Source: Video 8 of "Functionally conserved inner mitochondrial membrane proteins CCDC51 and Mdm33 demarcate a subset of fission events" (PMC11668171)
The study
The authors ask whether proteins inside mitochondria take part in shaping and remodelling the organelle. They study the human inner mitochondrial membrane protein CCDC51 and the yeast protein Mdm33, using depletion, overexpression and live imaging in cultured human cells and in yeast.

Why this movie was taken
It is one of several live recordings made to see how CCDC51 is distributed along mitochondria over time. It shows a small region of a wild-type U2OS cell (human osteosarcoma line) transiently transfected with GFP-CCDC51 (green, internally GFP-tagged) and mito-mCherry (magenta, mitochondrial matrix). Cells chosen for this analysis had low GFP-CCDC51 expression and tubular mitochondria. No drug treatment is described. Single panel, single-plane spinning-disk confocal, live at 37°C, about 1 s between frames; the printed clock runs from 0 to 110 s. Scale bar 3 µm.

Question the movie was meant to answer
How is GFP-CCDC51 distributed along mitochondria over time, and does its distribution bear any relation to changes in mitochondrial shape or connectivity?

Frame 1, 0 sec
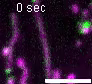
Mitochondria in this U2OS cell form a network of double-membraned tubules that is continually moved along the cytoskeleton, cut and rejoined. From other work, division is driven from outside, where ER and actin help narrow the tubule and the dynamin-related GTPase DRP1 constricts it; fusion uses mitofusins on the outer membrane and OPA1 on the inner. How proteins inside the organelle contribute is less clear. CCDC51 sits in the inner membrane, so the movie can test whether its position predicts where a tubule narrows, divides or joins another. Mito-mCherry fills the matrix and reports the tubule's shape and apparent continuity.

At the start the organelles are mostly tubular: one long, nearly straight mitochondrion spans over 4 µm, beside a kinked one and a shorter curved one. CCDC51 is already uneven, faint along the tubules but concentrated in discrete foci. One focus lies at the lower end of the kinked tubule, where matrix signal drops before another mitochondrial piece begins. This could be a constriction, a finished division or two neighbouring tips; one frame cannot decide. The strongest CCDC51 cluster adjoins a compact, rounded matrix body. Small isolated matrix spots may be fragments or tubules crossing the single focal plane.

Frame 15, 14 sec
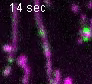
Motors and cytoskeletal anchors are probably repositioning these mitochondria, but no division or fusion is clear yet. The kinked tubule straightens and slides along its axis, carrying its CCDC51-tipped end about 0.7 µm. The matrix piece beyond that end follows, keeping a similar gap. This shared movement favours a mechanical link, perhaps a constriction too thin to show matrix or a tether left after division, over chance neighbours.

On the long mitochondrion, two CCDC51 patches travel toward each other. A compact focus enters from the far end after about 7 s and covers roughly 2 µm, at about 0.3 µm/s until 12 s and then much more slowly. From about 6 s a weaker patch moves up from the opposite end at only about 0.1 µm/s, together with a slight local swelling of matrix. Opposite movements cannot both come from the tubule sliding as a whole, so at least one assembly moves relative to it, although the compact focus hugs the flank and could ride a separate small body. The matrix stays continuous at both, so a focus does not by itself mark a break.

The rounded body now carries CCDC51 on two opposite sides, its second focus having strengthened, and it abuts a small matrix spot without proof of joining.

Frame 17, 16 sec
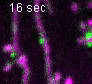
The kinked mitochondrion is making a new contact, an early step that could lead to fusion. Its lower end redirects over about 2 s, first as a faint extension and then as a dim matrix bridge reaching the rounded head of the curved mitochondrion. Motors or a shared ER contact could bring them together. The head stays about twice as bright as the kinked tubule, so matrix sharing is not shown, and overlap or docking remain possible.

The CCDC51 focus is no longer at the tip. It draws back to sit beside the new bridge, close to the small bright matrix body, and the lower piece again follows it, which supports the proposed tether. CCDC51 is thus near the contact, though not clearly at it.

On the long mitochondrion, the compact CCDC51 focus speeds up again, moving another 0.55 µm or so in 2 s without breaking the matrix. It now protrudes from the flank, slightly favouring a side bud or separate small body over diffusion within the tubule. The weaker patch and its matrix swelling keep coming from the other side and are now within about half a micrometre of it. The rounded body shifts with both its foci, so they probably belong to one organelle.

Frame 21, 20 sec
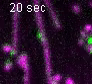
The contact between the kinked mitochondrion and the curved one has lapsed, at least for now. By 20 s the dim matrix bridge has faded, leaving a gap beside the curved mitochondrion's still-bright head. This looks like brief docking or overlap without matrix sharing so far, although a thin connection could have left focus. The CCDC51 focus now lies at the kinked tubule's thinned end, against the small bright matrix body. CCDC51 also caps the detached lower piece on the side facing that focus. Opposing signals could be remnants of a shared constriction, but no division was seen here.

Nearby, a thin tubule advances just over 1 µm between 16 and 19 s, then pulls back slightly, as expected if microtubule motors draw it out against membrane tension. Its tip lacks a bright CCDC51 focus, so extension does not seem to require one.

On the long mitochondrion, the two CCDC51 patches meet by about 17–18 s. From 19 s only one focus stands out and the local matrix swelling has flattened, so they may have merged or passed. The remaining focus reverses, backing up about 0.35 µm by 20 s in the direction the weaker patch was travelling. The tubule stays continuous throughout. The rounded body, both foci and neighbouring matrix pieces move together, suggesting linkage or shared transport.

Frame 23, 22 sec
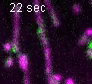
The kinked mitochondrion is touching the curved one again, so the contact is probably intermittent, or a thin link that dips out of focus. A faint strand reappears at 21 s and by 22 s again reaches the curved head. The head remains more than twice as bright as the kinked tubule, whose own matrix signal has hardly changed, so matrix sharing is still unproven. CCDC51 sits at the base of this strand, where the tubule thins, not at the junction itself. The lower piece rises a fraction of a micrometre with that focus, again supporting a tether.

Beside the rounded body, two dim matrix patches become one short rod. Fusion is possible, but a bent tubule settling into the focal plane is equally likely. No strong CCDC51 focus marks where they join. The body and its foci shift together while the rod's free end stays put, so the rod is less tightly coupled to them than I suggested.

The long mitochondrion's matrix stays continuous as its flank focus backs up another 0.3 µm and weakens.

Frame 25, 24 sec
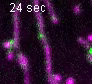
The kinked and curved mitochondria may now be starting to share matrix. Their thin link persists, and between 22 and 24 s the curved head dims by about a sixth while the kinked tubule brightens by about a fifth. The long mitochondrion nearby shows no comparable loss, so bleaching is unlikely. Opposite changes on the two sides fit mito-mCherry flowing through a newly opened fusion pore, although tilting of the two through the focal plane could mimic it.

The CCDC51 focus leaves the kinked tubule's end at the same time. It dims beside the tubule at 23 s, and by 24 s sits against the small bright matrix body, with a faint CCDC51 strand running to the lower piece. I had placed the focus on the kinked tubule, but it may belong to these two small bodies, perhaps joined by an inner-membrane bridge too thin to show matrix. The link to the curved head persists without a strong focus.

The short rod pivots: its free end barely moves, while its inner end swings from the bright matrix spot toward the rounded body's CCDC51 focus. That argues against stable fusion with the spot and suggests the inner end is coupled to the body, or merely overlaps it.

The long mitochondrion stays continuous as its flank focus advances about 0.3 µm, so that focus moves back and forth.

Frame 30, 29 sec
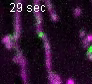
The kinked and curved mitochondria have probably fused. The curved head, over twice as bright as the kinked tubule at 22 s, drops to the same level by 27–29 s, and the tubule keeps the brightness it gained. The long mitochondrion hardly changes, so this is not bleaching. Convergence within about 6 s fits matrix mixing through a fusion pore, even though the visible link stays thin and weakens around 27 s. The head's change to a more tubular shape and a focus shift could contribute, so it is not proven. CCDC51 lay nearby at the tubule's end just before, but no strong focus marks the link now.

The two small bodies beside the kinked tubule close their gap by 26–27 s and form a two-lobed body, consistent with fusion or with a tethered pair recoiling together. Their CCDC51 focus stays on the side facing the tubule and dims.

On the long mitochondrion, the CCDC51 focus brightens after 25 s and barely moves, while the tubule above it shifts sideways. CCDC51 thus comes to lie in line with the tubule at a new bend, which weakens my side-bud or separate-body idea. Matrix is not clearly reduced at the focus. At its lower end, an adjoining matrix body blends into a broader, dimmer swelling, without a strong CCDC51 focus.

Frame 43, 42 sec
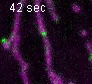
The long mitochondrion is developing a persistent matrix-thin zone that converges on its CCDC51 focus. It straightens, so the offset at 29 s was mostly bending. At 30–34 s matrix is lowest about 0.3–0.45 µm below the focus; by 36–42 s the thin zone deepens and lies within about 0.2 µm of it. The focus itself stays nearly still. The segment above is now somewhat brighter than the one below, as a narrowing that limits exchange might produce, but no division has occurred. A thin zone that starts beside CCDC51 and then meets it suggests the focus did not simply create it on the spot.

The kinked and curved mitochondria stay equally bright. Their thin link thickens after 31 s, and by 40 s matrix runs evenly through it at nearly full tubule width, as expected when a fusion neck widens. No strong CCDC51 focus marks the junction.

The small two-lobed body pulls away from this tubule by 36 s, and its CCDC51 focus brightens while shifting to the opposite side, probably as the body rotates. Its lobes look distinct again at 40 s, weakening my fusion reading. At 42 s a dim side bridge reaches the tubule, with the focus at the body's far end.

The short rod separates from its upper end by 40 s without a CCDC51 focus at the gap, through division or focus loss. The neighbouring tubule retracts almost out of view by 40 s and re-extends by 42 s.

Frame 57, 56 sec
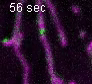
The small body docks side-on with the kinked tubule, but its matrix does not visibly mix. The bridge thickens by 47 s, and from 51 s matrix signal runs through a short side arm into a three-way junction. Yet the arm stays about 1.6 times brighter than the tubule shaft on either side through 56 s, without the levelling seen when the kinked and curved mitochondria joined. Overlap, or docking with the inner membranes still separate or joined by a narrow pore, fits better than full fusion; elsewhere, touching mitochondria can couple electrically without exchanging matrix protein (PMC3981180). CCDC51 stays along the arm's free end, away from the junction.

On the long mitochondrion, the CCDC51 focus holds its position and now spans the tubule like a band, strengthening the case that it belongs to this organelle. The matrix-thin zone almost coincides with it, falling to roughly half the signal above, and the segment above stays brighter than the one below, consistent with a narrowing that limits matrix exchange. The segments stay aligned, and no division is evident.

A neighbouring tubule extends about 2.2 µm, mostly by 47 s, peaks near 53 s and retracts about half a micrometre. Motor pulling against membrane tension fits this, and again the tip carries no strong CCDC51 focus.

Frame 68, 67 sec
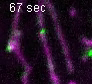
The mitochondrion beside the long one is being drawn out, probably by kinesin pulling its tip along a microtubule. That tip, which retracted before, advances about 1.7 µm, fastest up to about 61 s. Again no strong CCDC51 focus leads it.

On the long mitochondrion, the constriction is probably tightening, just to one side of the CCDC51 band. The band holds position, but by 64–67 s the matrix minimum has shifted to about 0.2 µm above it and fallen to around half the signal of the tubule on either side. The segment above also loses the extra brightness it had, as stretching or drainage would produce. The segments remain aligned, so division is unproven.

The small body's side arm swings and shortens until it lies against the kinked tubule. Matrix looks bright there, but only where the two overlap: the shaft on either side gains nothing, and the arm stays about twice as bright. Folding alongside therefore fits better than a fused branch being absorbed. CCDC51 keeps to the arm's outer end, not the junction.

A strong CCDC51 cluster enters beside separate-looking matrix pieces at the field's edge from 62 s. It could mark a constriction or a previous break, but their earlier connection was out of view.

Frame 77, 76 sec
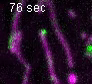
The long mitochondrion divides at its persistent CCDC51 focus, the clearest link so far between this protein's position and a change in connectivity. Matrix signal still reaches the focus from above at 67 s. By 68 s a gap has opened just above it, and the upper end recoils quickly until 70 s, then withdraws more slowly, leaving roughly 1 µm. Recoil suggests that membrane tension was released by scission, probably by DRP1, which is unlabelled here. Loss of focus is less likely because the gap persists and the lower piece stays in place. CCDC51 remains on the lower daughter's new tip, with no comparable focus on the other end. It therefore marked the site beforehand, but this does not show that it caused the cut.

The neighbouring tubule's tip touches or overlaps a much brighter mitochondrion at 70 s, then separates by 72 s without visible matrix equalisation.

Along the kinked tubule, the side arm remains pressed alongside, still partly distinct, so absorption is unproven; its CCDC51 focus weakens and spreads along the outer flank.

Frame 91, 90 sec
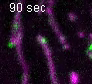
The neighbouring tubule now retracts after its unproductive contact with the bright mitochondrion. Its tip holds until 79 s, withdraws about 1.3 µm by 88 s, slowing toward the end, then stalls. The end looks bulbous around 83 s, as if membrane tension shortens the tubule once kinesin or an anchor lets go, though dynein could also pull it back. No strong CCDC51 focus accompanies this.

The lower daughter stays separate from its former partner, supporting true division. From about 84 s its end shifts back and hooks sideways, and CCDC51 slips from about 0.15 µm to 0.4 µm behind the tip, so a nub of matrix extends past the focus. The focus persists over 20 s after scission. CCDC51 therefore isn't dispersed by division, and a focus does not always mean an imminent cut.

The kinked tubule straightens. CCDC51 regathers at the side arm's outer end by 78 s, and by 90 s that end projects outward again, still brighter in matrix than the tubule, so it had folded alongside rather than been absorbed. A second, weaker CCDC51 focus appears farther up, without a visible break.

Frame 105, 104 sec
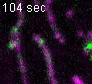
The kinked tubule narrows, or appears to, at its upper CCDC51 focus, then partly recovers. The focus is brightest near 92 s, then varies but stays where a thin upper shaft meets the wider region below. At 92–98 s matrix just above it drops to about 60% of the level on either side, with a small bead beyond, recalling the arrangement before the long mitochondrion divided. From 100 s that dip becomes shallower, and by 104 s the shaft bends there with matrix still reaching the focus. A reversible constriction or a passing tilt would both fit; in neurons, inner-compartment constrictions can be repetitive and reversible (PMC5472732). The wide region resolves at times into two parallel strands, suggesting the side arm lies alongside the tubule, perhaps forming a small loop. Its lower end keeps its own CCDC51 focus. Just below the arm the matrix dims to roughly half from about 98–100 s without a strong CCDC51 focus, from thinning or focus loss.

The lower daughter stays separate. Its matrix nub extends slightly farther past the CCDC51 focus, and a shallow dip in the shaft just below could be a new constriction or a bend.

The neighbouring tubule resumes its retraction, drawing back roughly half a micrometre and becoming uneven near its tip, probably as tension relaxes. No strong CCDC51 focus marks those swellings.

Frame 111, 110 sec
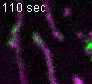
The kinked tubule ends the recording undivided, so its upper CCDC51 focus has not repeated what happened on the long mitochondrion. The focus stays at the bend, fades around 108–109 s and is compact again by 110 s, with matrix signal still reaching it from above. Below the side arm the matrix stays dim but traceable, without a strong CCDC51 focus, so thinning there and tilt out of focus remain equally possible.

The lower daughter remains separate and continuous into its nub, which weakens the second constriction I suggested. Its CCDC51 focus is distinct until 109 s; at 110 s the signal looks spread along the end, with a faint patch at the tip. That could be redistribution within the inner membrane, but one frame cannot separate it from flicker. The neighbouring tubule's retraction stalls.

Overall, CCDC51 foci are mobile, can persist at one site, and marked one division beforehand, but others persisted without a cut. Position alone therefore neither predicts scission reliably nor shows that CCDC51 causes it.

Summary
Mitochondria in this U2OS cell form tubules that motors and membrane tension move while division and fusion remodel them. CCDC51, in the inner membrane, is faint along the tubules and concentrated in foci. On the long mitochondrion, one focus travels about 2 µm by 14 s and meets a weaker patch moving the other way at 17–18 s. The remaining focus shifts back and forth, then settles from about 29 s. A matrix-thin zone appears 0.3–0.45 µm below it at 30–34 s, converges on it by about 42 s and lies just above it by 64 s, deepening to around half the flanking signal. At 68 s the tubule parts there. The upper end recoils, which favours scission, probably by DRP1 (unlabelled). CCDC51 stays on the lower daughter until at least 109 s.

Elsewhere, the kinked and curved mitochondria make intermittent contact from 16 s and probably fuse at about 23–29 s, when their matrix levels converge; the neck widens by 40 s. A small body docks side-on with the kinked tubule by 51–56 s, but its matrix stays brighter, so full fusion is doubtful. A neighbouring tubule repeatedly extends and retracts, touches another mitochondrion at 69–70 s without visible mixing, then withdraws from 79 s. Matrix dips reversibly at the kinked tubule's upper CCDC51 focus at 92–98 s, with no cut by 110 s.

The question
The movie answers this partly. It clearly shows CCDC51 in uneven, mobile foci that can persist at one place (0, 20, 42 s). It gives one good case of position preceding a connectivity change: the focus sits at or beside matrix thinning on the long mitochondrion (36–67 s), division follows at 68 s, and CCDC51 marks one new tip (76 s). The relation is not strict. The focus passed along continuous tubule earlier (7–20 s), and the kinked tubule's foci persist without division (90–110 s). At the probable fusion, a focus lay near the contact at 16–22 s but left by 24 s, and none marked the link as matrix levels converged. One event in one plane, without perturbation, cannot establish prediction or cause.

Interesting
1. Only one daughter visibly keeps the CCDC51 focus after division (68–110 s), and the last matrix minimum lay about 0.2 µm to the other side of the focus. Scission may occur beside the assembly. I am confident of the asymmetry here; two companion recordings also leave the focus on one daughter, at least briefly, but they are chosen examples. Volumetric imaging of many divisions with labelled DRP1 would measure the offset.

2. The matrix-thin zone starts beside the CCDC51 focus and moves through it over about 30 s, while the focus hardly moves. CCDC51 may be captured near a constriction made by something else, such as ER contact, rather than start it. In neurons, inner-compartment constriction can precede division and occur independently of DRP1 (PMC5472732). I am moderately sure of the order, because the offsets approach the resolution limit. Imaging ER, DRP1 and CCDC51 together, with and without DRP1, would test it.

3. Two contacts behave differently. The curved mitochondrion's matrix levels with its partner in about 6 s, whereas the small body stays about 1.6–2 times brighter for most of a minute after docking, with CCDC51 at its far end. It may be held before inner-membrane fusion, or simply overlap. I am fairly sure of the brightness difference, less of the cause. Matrix photoactivation would settle it.

